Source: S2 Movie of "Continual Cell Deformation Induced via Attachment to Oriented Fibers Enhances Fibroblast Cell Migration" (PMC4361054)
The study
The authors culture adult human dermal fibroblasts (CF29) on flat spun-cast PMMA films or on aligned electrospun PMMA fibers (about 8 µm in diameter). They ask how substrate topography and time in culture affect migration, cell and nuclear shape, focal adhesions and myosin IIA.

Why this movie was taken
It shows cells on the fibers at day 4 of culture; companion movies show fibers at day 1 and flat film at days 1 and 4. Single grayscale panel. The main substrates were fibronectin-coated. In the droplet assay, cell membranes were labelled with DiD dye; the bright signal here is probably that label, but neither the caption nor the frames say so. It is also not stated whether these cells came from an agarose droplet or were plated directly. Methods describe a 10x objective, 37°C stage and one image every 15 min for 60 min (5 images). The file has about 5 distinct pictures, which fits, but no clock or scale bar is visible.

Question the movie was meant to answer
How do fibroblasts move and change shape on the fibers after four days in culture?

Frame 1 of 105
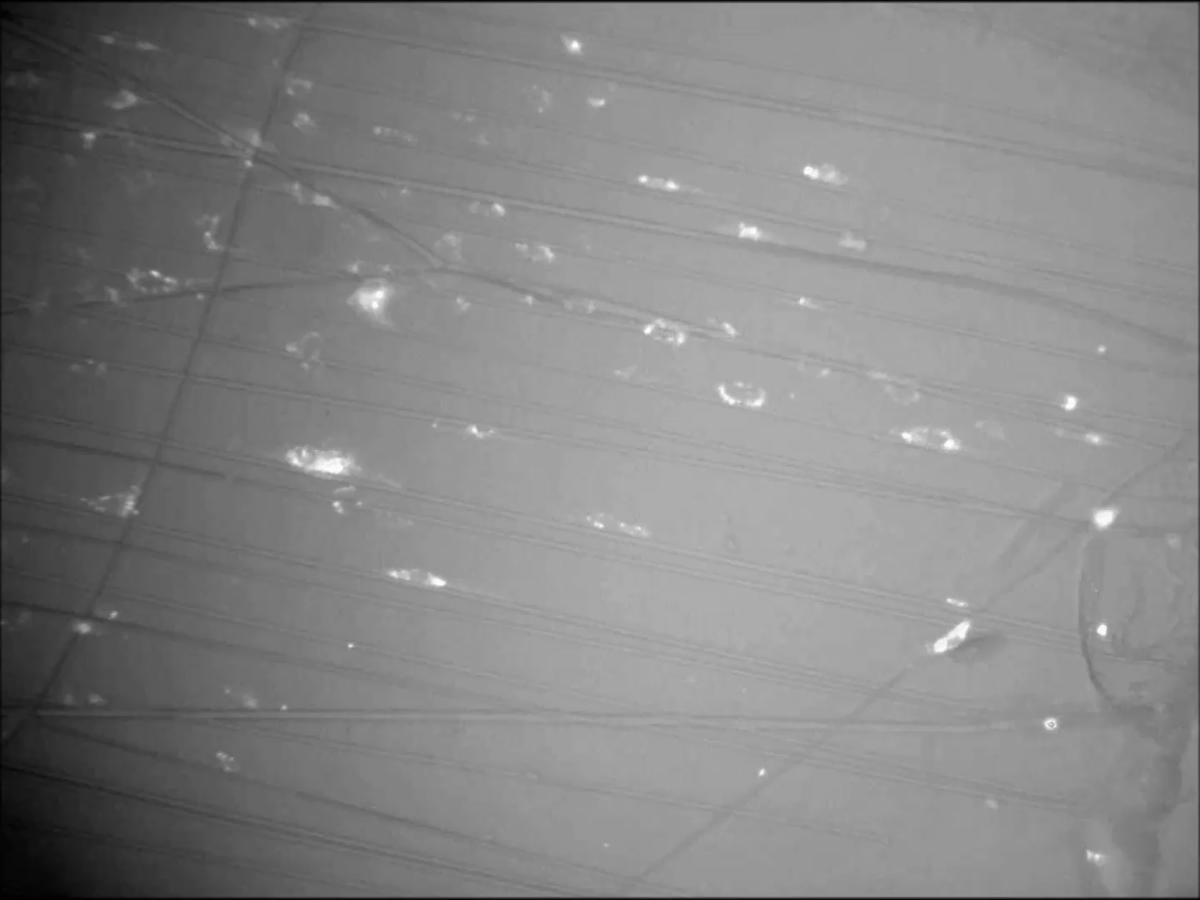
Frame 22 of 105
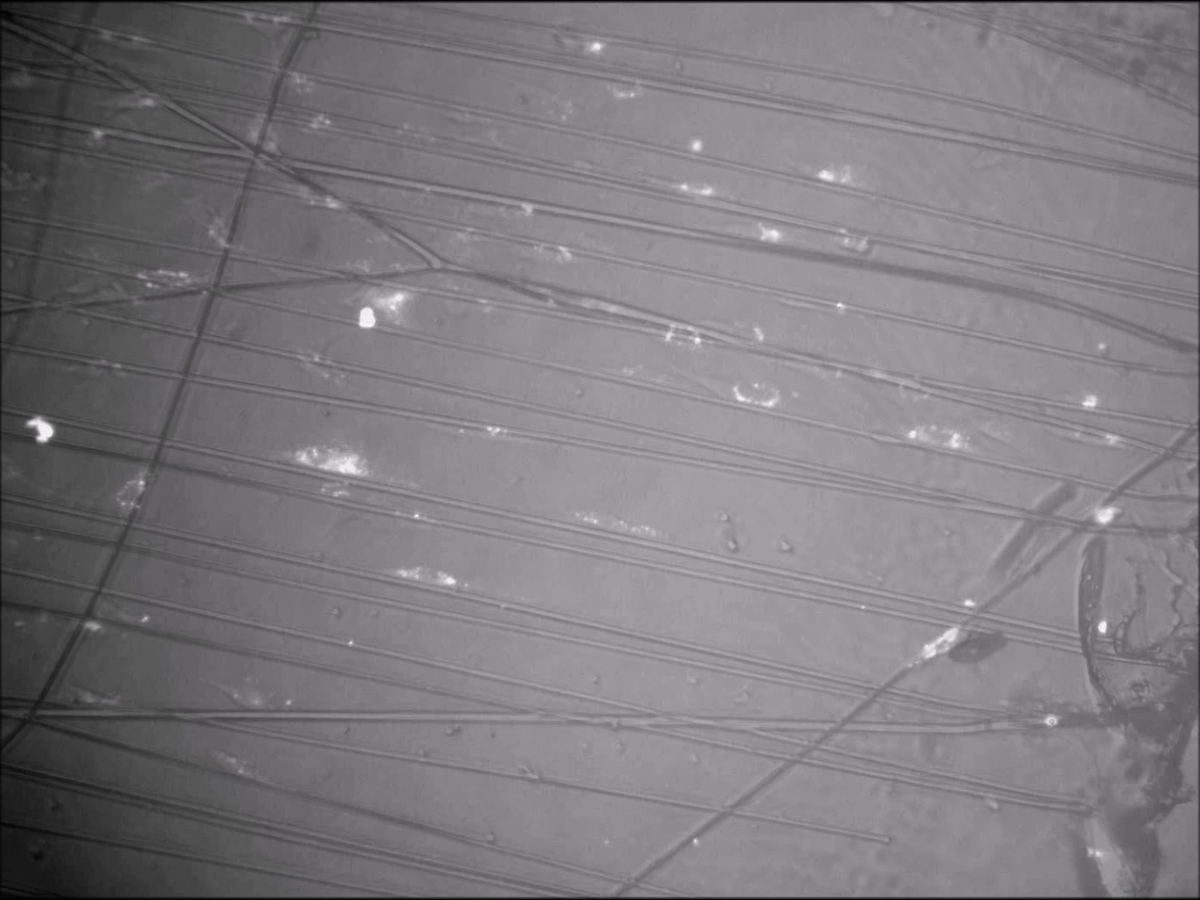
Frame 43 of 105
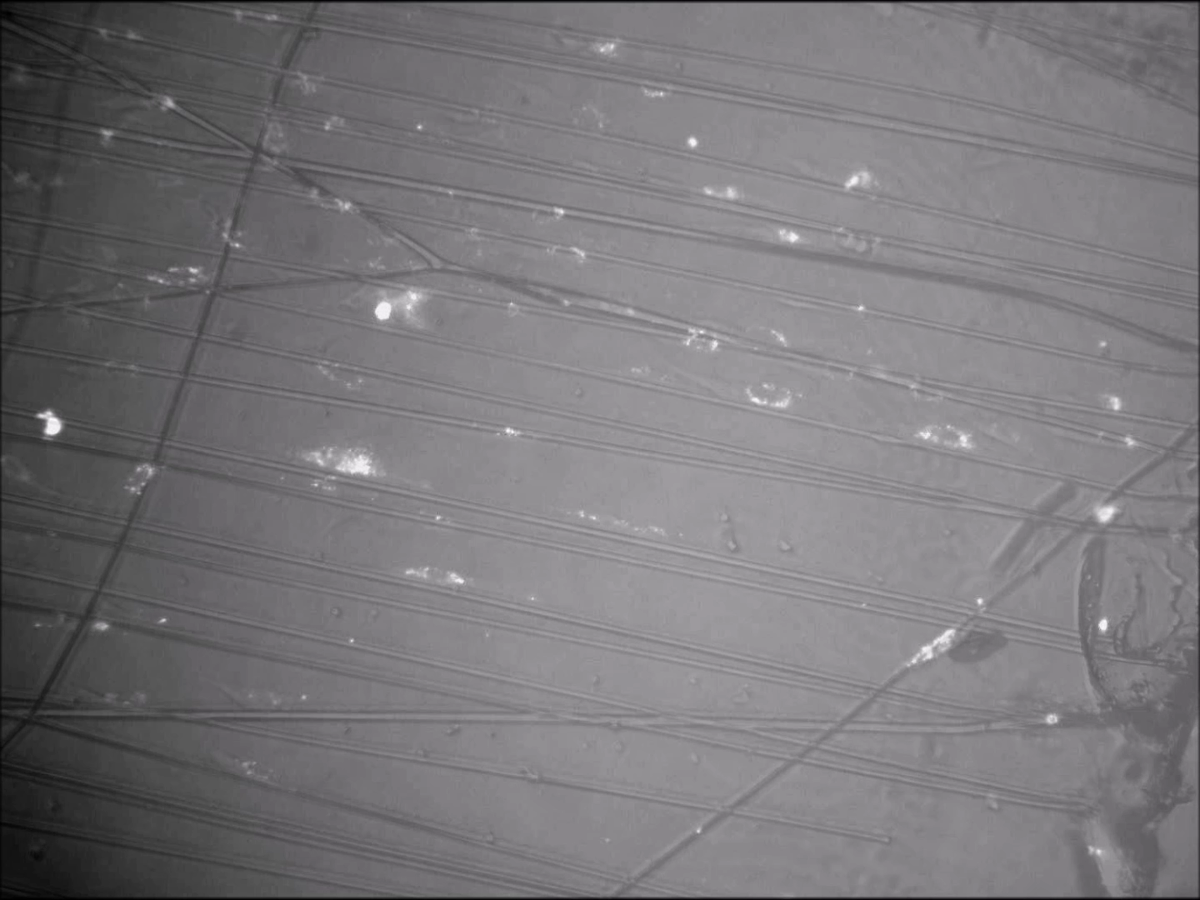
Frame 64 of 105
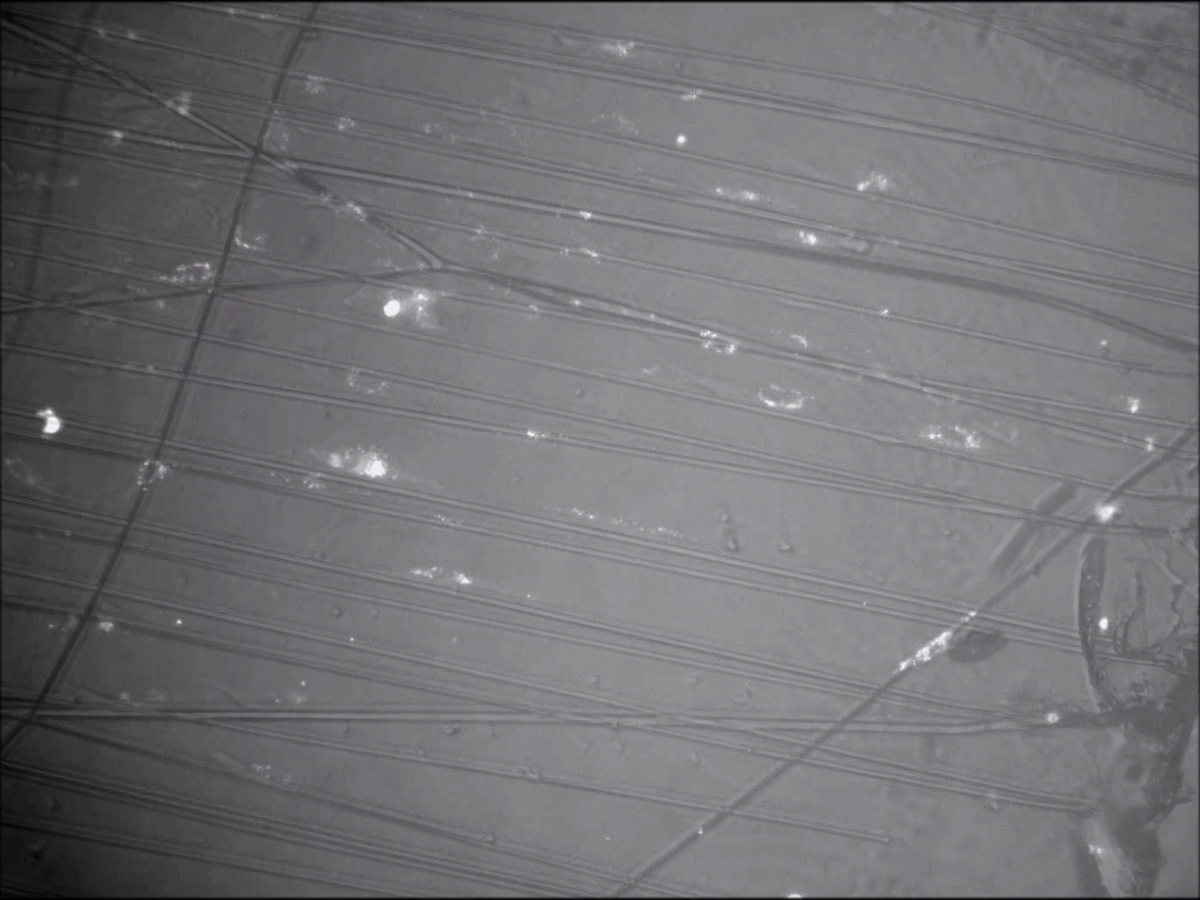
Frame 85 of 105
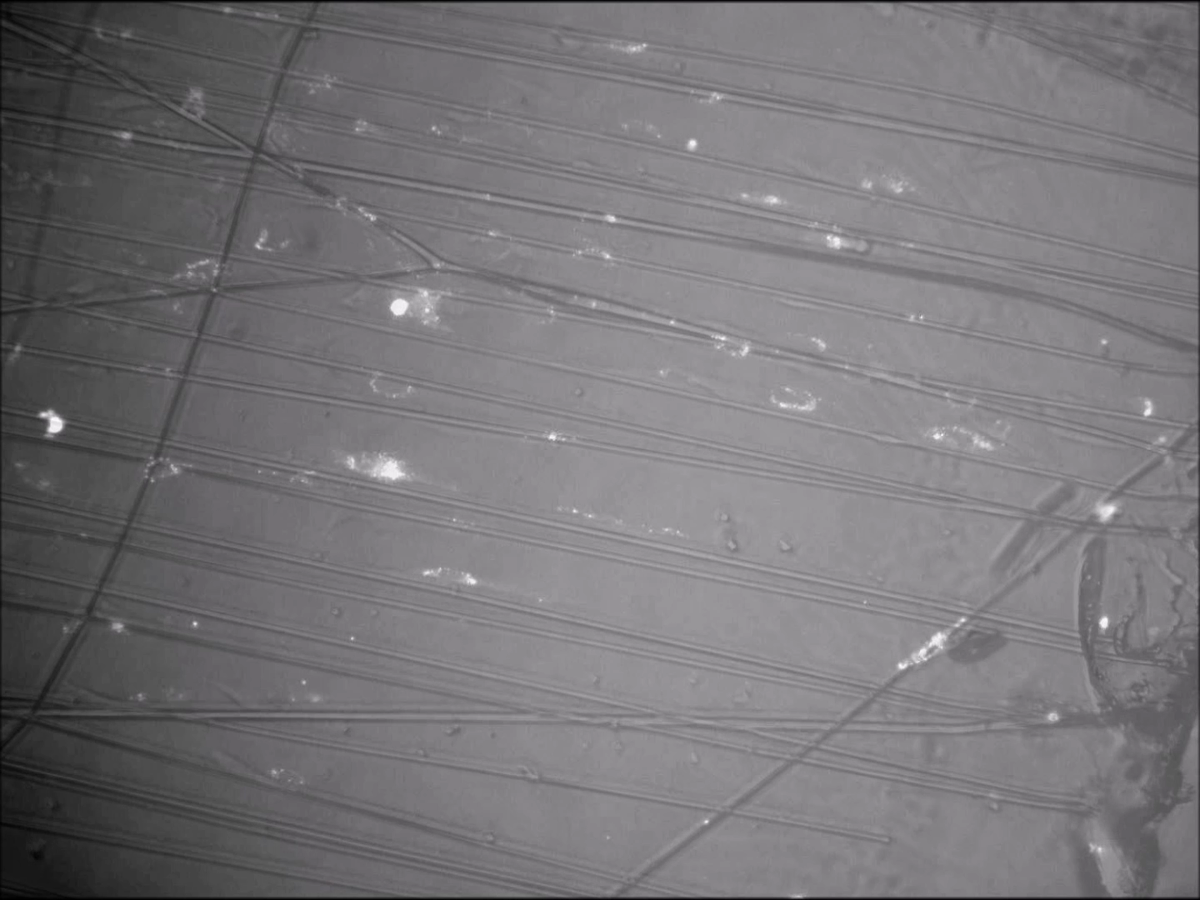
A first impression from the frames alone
At the oblique strand a small body takes the sharper of two possible turns and follows a cell already there. The body arrives travelling with the main stream, then stretches along the strand and moves back down it. From its approach direction, the other arm of the strand would have needed a much smaller turn and kept it going toward the sparser side. Turning onto a crossing fiber was noted, but not that the choice opposes both its previous polarity and the general bias. Inference: it may follow a matrix or membrane trail left by the leading cell, adhere to that cell's rear, or sense a difference between the two arms. It could also be a detached piece of the leading cell being pulled in.

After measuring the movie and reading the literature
Small labelled body turns sharply behind another cell
One small dye-labelled body moving with the crowd reaches a crossing fiber, turns back sharply and closes in on a cell already there, but this is one event, and the test for whether it was following that cell cannot be made from this movie.

The claim of following needs a test this movie cannot supply: many crossings, with and without a cell on one arm, and a nuclear label. There is one event. What follows is a description of that event and its limits.

Fibroblasts on aligned plastic fibers mostly creep along them. Here 52 of 76 tracked objects move right and 9 move left. One small labelled body runs with this stream along an aligned fiber for two intervals, at headings of +16 and +7 degrees. It then reverses down an oblique strand at +127 and +144 degrees. The strand's arms point at -40 and +140 degrees. The gentle turn would have been about 50 degrees; the one taken was about 130. Going straight on was a third choice. The fluorescent layer slips about 7 pixels against the fibers; correcting this puts the body closer to the strand and leaves the turn unchanged. The gap to the larger cell falls from about 33 to 6 pixels while that cell slows from 14 to 3 pixels per interval.

The body's identity is open. Its signal is about a tenth of the larger cell's. Many cells here show only a few dye spots, so a dim separate fibroblast is likeliest. It may instead be a tail or piece of the larger cell. No labelled tether is visible, but an unlabelled one would not show.

I counted other tracks at the oblique fibers on the left. None of 8 reversed, and about 4 of these truly meet an oblique fiber from the side. That cuts both ways. The sharp turn is unusual in this field, so I cannot call it routine. But none of the 8 was scored for an occupied arm, so the count says nothing about following. The route by which the larger cell reached the strand is unseen, and both arms may carry its trail. The other arm is not empty: a large bright object that hardly moves sits about 155 pixels up it.

The other three movies offer no comparable crossing. The source paper's text and all seven figures do not describe crossings or following. Steering of skin fibroblasts at crossed electrospun fibers is published, and return to cell footprints is known in epithelial cells. What is left as new is the choice of the sharper, occupied arm: seen once, cause untested. I rate it a single case of known steering, or of a cell part being drawn in.

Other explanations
1. Part of the larger cell (tail, side process or shed piece) drawn in (about 0.3). For: about a tenth of that cell's signal and within about 20 px of its upper end in picture 1; ends almost touching; would explain why it alone reverses. Against: for two intervals it moves along the aligned fiber while the larger cell moves away; no labelled tether in pictures 2-3, though an unlabelled one would be invisible.
2. Real following of a neighbour by contact or trail (about 0.10). For: 1 of 1 occupied-arm event goes to that arm, against 0 of 8 other tracks reversing; the gap closes. Against: one event; no trail imaged; the larger cell's route to the strand is unseen, so both arms may carry its trail; a large bright nearly immobile object lies about 155 px up the other arm, so that arm is not empty.
3. Drift, registration or drifting debris (about 0.05). Against: the turn reverses x by about 21 px while specks move 1-6 px.

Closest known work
Nearest: PMC12300551 (opened). Human skin fibroblasts on crossed electrospun fibers steer, anchor or bridge at intersections. Same: redirection onto a crossing fiber. Different: about 90 deg crossings, 3 um fibers, non-adhesive base. Left as new, and unproven: choice of the sharper, occupied arm; I saw no test of occupancy in the passages read.
PMC8257581 (opened in part): MDCK cells leave long-lived fibronectin and laminin footprints and turn back toward visited areas. Candidate mechanism; different cell type, printed lines, no junction.
PMC5809563 (first part opened): glioblastoma cells lose persistence on crossed nanofibers; no neighbour effect in the part read.
PMC7213982 (abstract only): contact following in a Dictyostelium mutant.

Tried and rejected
Repeated frames: only five time points. Drift: found, corrected, does not create the turn. Re-used transmitted picture: texture correlation between pictures 2-5 is about 0.9, so neither proven nor excluded. Labelled tether: none seen in pictures 2-3. Steady fading: signal does not fall steadily. Sharp reversal as a common event at oblique fibers: 0 of 8 others, which counts against calling it routine in this field. First drift script gave no output and was rerun.

